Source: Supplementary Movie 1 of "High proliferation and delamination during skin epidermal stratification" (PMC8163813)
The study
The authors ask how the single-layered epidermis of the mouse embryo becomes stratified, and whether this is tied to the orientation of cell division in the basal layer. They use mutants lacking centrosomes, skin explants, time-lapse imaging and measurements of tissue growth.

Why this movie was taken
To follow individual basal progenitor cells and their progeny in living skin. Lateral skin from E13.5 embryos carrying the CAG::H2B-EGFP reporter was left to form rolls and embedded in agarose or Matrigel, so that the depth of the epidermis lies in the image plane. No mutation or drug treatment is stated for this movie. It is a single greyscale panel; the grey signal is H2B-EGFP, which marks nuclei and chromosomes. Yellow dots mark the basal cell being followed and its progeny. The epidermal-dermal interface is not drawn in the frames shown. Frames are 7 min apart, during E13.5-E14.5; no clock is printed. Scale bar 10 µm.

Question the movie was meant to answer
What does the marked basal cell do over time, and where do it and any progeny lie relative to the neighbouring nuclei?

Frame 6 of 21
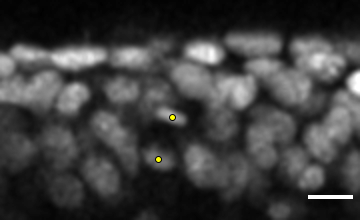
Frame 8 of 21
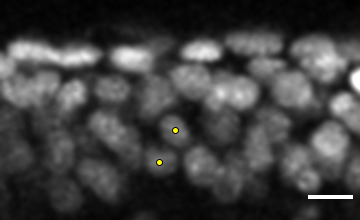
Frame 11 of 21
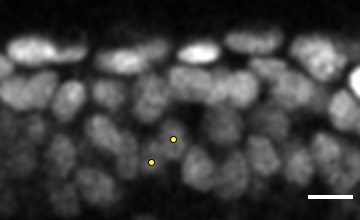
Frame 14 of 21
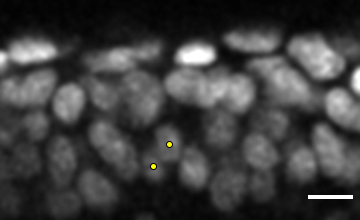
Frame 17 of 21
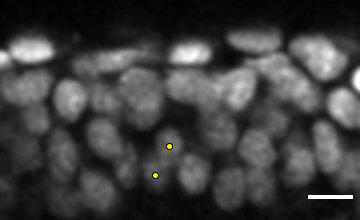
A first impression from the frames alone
A nearly upright basal division whose outer daughter comes back toward the basal level instead of joining the suprabasal row. Seen: two chromosome sets part about 10 µm along an axis within 20° of the inside-outside direction. The outer nucleus then sinks about 7.5 µm, far more than the deep neighbour, while the suprabasal row stays put. Known: in other work, divisions this steep usually give a suprabasal daughter. Inference: at this stage spindle angle need not fix the layer, so a cell can be displaced out by division and re-enter. The outer nucleus ends no farther outward relative to the deep neighbour than the mother's did in frame 1, so its remaining offset is compatible with a staggered basal layer. One pair only, with no membrane, interface or fate marker.

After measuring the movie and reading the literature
Upright skin-cell division whose outer daughter sinks back
In one embryonic mouse skin cell that divides almost straight up, the outer daughter's nucleus sinks part of the way back toward its neighbours within about half an hour, which is what the source paper published this movie to show and counted in 44 of 94 such divisions.

Basal position, contact and fate cannot be tested in this movie: only nuclei are labelled, in one plane. What follows concerns nuclear position in one marked division (1 of 1), with one contrasting division in Movie 2.

The embryonic epidermis builds upper layers from a basal sheet. The usual view is that an upright division places the outer daughter in the next layer. Here the outer daughter comes part of the way back.

The event is real. At frame 6 the chromosome sets are about 10 µm apart, 14-18° from vertical. By frame 21 the outer nucleus has sunk 6.4-6.7 µm by two dot-free trackers, or 7.6 µm by the authors' dots. All 12 usable neighbour tracks sank less, with a median of 1.0 µm. There is no matching surface drift, repeated frame or brightness jump.

The return is smaller than first written. The sister, right deep neighbour and tissue edge sink 2.2-4.4 µm too, leaving about 2-4.5 µm of own movement. The gap to the sister closes from 10.0 to 6.7 µm in frames 6-10 and then holds. Against a special early drop, 2 of 12 neighbours sank as much in that window. The outer nucleus ends no farther out than the mother by the dot (5.1 against 5.3 µm) but farther by the blob (6.7 µm), and farther from the tissue edge (7-9 against about 4 µm). Full return to basal depth is not shown.

In Movie 2 a similarly steep pair starts 10.1 µm apart, dips to 8.7-8.9 µm at times, and ends at 12.9 µm. Movie 3 cannot test return.

The best reading is that division displaces one daughter from a crowded pseudostratified layer and its nucleus drops back beside its sister. Recoil after anaphase and tissue sinking contribute, and rotation out of plane cannot be excluded. The cause is untested.

As a finding it is already published. The movie's legend says the outer daughter remains in the basal layer, representative of 44 of 94 cells. Fig. 5a shows this very cell with the interface drawn, and the text says almost half of such daughters join neighbouring basal cells and that stratification is most likely independent of division orientation. Supplementary Fig. 5 validates the rolls but gives no fate for tracked cells; reviewers asked for that and the authors deferred it. The nearest other paper opened, PMC6959978, describes return of oblique daughters that keep basal contact, while perpendicular ones persist.

What is left is the timing, from one pair per class: a hint only. The first reader rediscovered the paper's stated result, so the score is low.

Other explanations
1. Ordinary recoil and nuclear re-expansion after anaphase, with the cell really staying in a second row. FOR: the approach is confined to 28 min, as the nuclei swell, and the end position is not full basal depth. AGAINST: Movie 2, with the same starting gap, shows only temporary dips to 8.7-8.9 µm and ends wider (1 cell). As a contributor about 40%; as the whole account about 15-20%.
2. Tissue sinking or tilt. FOR: bottom edge, sister and right neighbour sink 2.2-4.4 µm, roughly half the descent; 2 of 12 neighbours sank as much early. AGAINST: the gap to the sister closes while the sister is nearly still (0.2 µm, frames 6-10). Sole cause about 5%.
3. Rotation out of the optical plane shortening the apparent gap. FOR: one plane; angle opens from 14° to 27-37°. AGAINST: both nuclei stay visible. About 10-15% as a major cause; not testable.
4. Dot-placement bias. FOR: late dots usually lie below the peak. AGAINST: two dot-free trackers give 6.4 and 6.7 µm. Sole cause below 2%.

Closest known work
PMC8163813 (opened; source): nearest. Same cell, same claim, 44/94. Left as new: only the timing of the gap closing, from one pair.
PMC6959978 (opened, passages): live E16.5 epidermis; oblique anaphases (30-60°) reorient within an hour, about 60% to planar, with retained basal contact predicting planar. Same: displaced apical daughter returns within an hour. Differs: perpendicular divisions persist there and almost never keep contact; later stage; membranes labelled.
PMC6592681 (opened, passages): E14.5 live imaging; section heading says division plane strongly predicts daughters' positional fate. Differs: opposite emphasis.
PMC13120672 (opened, passages): considers failed reintegration of displaced apical daughters in integrin-beta4 mutants; cites the source for delamination in roll explants.
PMC11075550 (abstract in search only): Drosophila follicle cells born out of plane reintegrate via Neuroglian/Fas2.

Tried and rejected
Drift or stage motion: surface band moves slightly the other way. Dots as sole source: two dot-free trackers agree. Blob peaks failed at frame 16 (none) and jumped at frame 20 (y 165); discarded. Watershed masks leak into the lower nucleus in many frames from 10 on; areas not used, descent treated as an upper value. In a check the left-deep and suprabasal tracks stuck on stale pixels and were not used; a check retracked all nuclei, but several of its tracks have poor match (below 0.75) or converge on the same end point, especially in Movie 2, so Movie 2 neighbour medians were not used. An earlier idea that the early drop is uniquely active was narrowed: 2 of 12 neighbours sank as much in that window. Fig. 5a interface not quantified, as the figure is not in the sandbox; the tissue bottom edge is a proxy on a curved interface. First drift script failed, rerun in a check.

